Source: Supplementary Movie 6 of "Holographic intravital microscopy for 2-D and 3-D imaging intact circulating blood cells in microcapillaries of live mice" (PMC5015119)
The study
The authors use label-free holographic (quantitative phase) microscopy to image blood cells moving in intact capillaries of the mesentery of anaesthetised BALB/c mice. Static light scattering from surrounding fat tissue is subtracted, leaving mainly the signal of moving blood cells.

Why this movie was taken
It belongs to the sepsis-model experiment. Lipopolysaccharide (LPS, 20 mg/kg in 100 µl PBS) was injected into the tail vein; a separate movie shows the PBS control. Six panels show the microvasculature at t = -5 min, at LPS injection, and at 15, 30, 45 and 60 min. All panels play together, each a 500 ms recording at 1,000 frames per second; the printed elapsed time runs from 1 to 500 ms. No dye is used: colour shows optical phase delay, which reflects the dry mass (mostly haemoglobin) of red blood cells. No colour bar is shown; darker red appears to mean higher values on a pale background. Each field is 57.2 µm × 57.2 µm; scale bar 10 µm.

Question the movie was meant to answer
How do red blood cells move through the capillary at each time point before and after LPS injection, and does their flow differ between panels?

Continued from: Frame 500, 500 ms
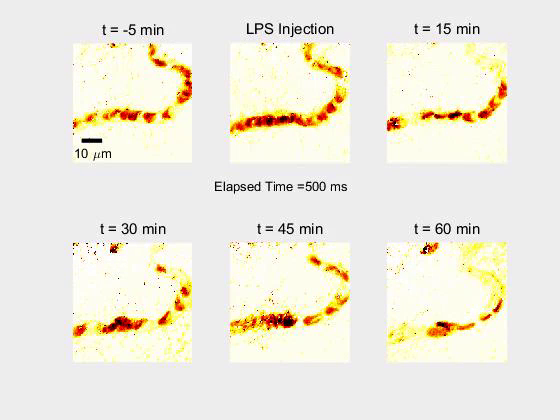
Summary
Pressure drives haemoglobin-rich red cells through one mesenteric capillary loop, where they deform, queue and spread apart again. In every recording they travel down through the bend and into the straight segment, slowing in steps from inlet to bend to straight segment. Before LPS they flow throughout, at about 1.3 mm/s in the inlet, 0.9 in the bend and 0.7 in the straight segment, with one slow swell. At injection they creep below 0.1 mm/s until about 60 ms, then restart, reaching about 0.7 in the bend before settling near 0.4 (0.25–0.3 in the straight segment). At 15 min cells start sparse and later arrive in groups, at about 0.1–0.3 mm/s. At 30 min speeds are similar, with knots recurring at one site. At 45 min the column nearly stops from about 50 to 295 ms apart from a weak stir near 215 ms, surges briefly near 305 ms, then flows again from about 380 ms while a dense patch creeps. At 60 min near-stasis gives way to a burst at about 170–235 ms, a near-stall until about 470 ms, then a second burst. Vessel geometry, crowding and changing pressure or downstream resistance probably all contribute.

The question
Partly answered. Flow clearly differs between panels: average bend speed falls from about 0.9 mm/s before LPS to 0.4 at injection, 0.2 at 15 and 30 min and 0.13 at 45 and 60 min, where flow is also stop-and-go. Cell filling is not a flow measure: the injection and 45 min vessels look full while moving slowly. In the paper's separate PBS recording, of a different vessel, red cells in a narrow branch keep moving at about 0.4–1.7 mm/s at all six time points, with no stop-and-go at 45 or 60 min but about two-fold differences between recordings. In other work, sepsis increases stopped and intermittent capillaries (PMC3224481). The pattern therefore fits LPS impairing perfusion, but a near-stop was already present at injection, and half-second samples of one capillary per condition cannot establish cause.

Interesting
1. At 60 min, bursts begin about 300 ms apart, separated by a near-stall of roughly 240 ms, and all cells in view start and stop together. At 45 min, early surges are instead about 90 ms apart. Pressure or resistance outside the field probably sets the flow; its cause is uncertain. Longer recordings with ECG, arterial pressure and a view of both junctions would help.

2. Also at 60 min, a smooth, lower-phase cell about 11–14 µm long, roughly twice a red cell's length, waits in the inlet from the first frame, leads the red cell train, broadens in the wider segment (459–476 ms) and is passed alongside by a red cell (500 ms). It is probably a leukocyte adding resistance without blocking. Because the stops involve every cell at once, it need not be their cause. Confidence in its identity is moderate. Ly6G or CD45 labelling with phase imaging would test it.

3. Red cells slow after the bend even before LPS, including cells with only plasma ahead, and the speed ratio between segments stays nearly fixed as flow varies, so a widening lumen (cell tracks about 4.4 to 5–6 µm wide) is the main cause. At 45 min the slowing is stronger, which suggests crowding adds to it. Two-lane flow appears at injection (191–222 ms). Confidence is moderate. A plasma dye for lumen width and cell tracking would separate these effects.

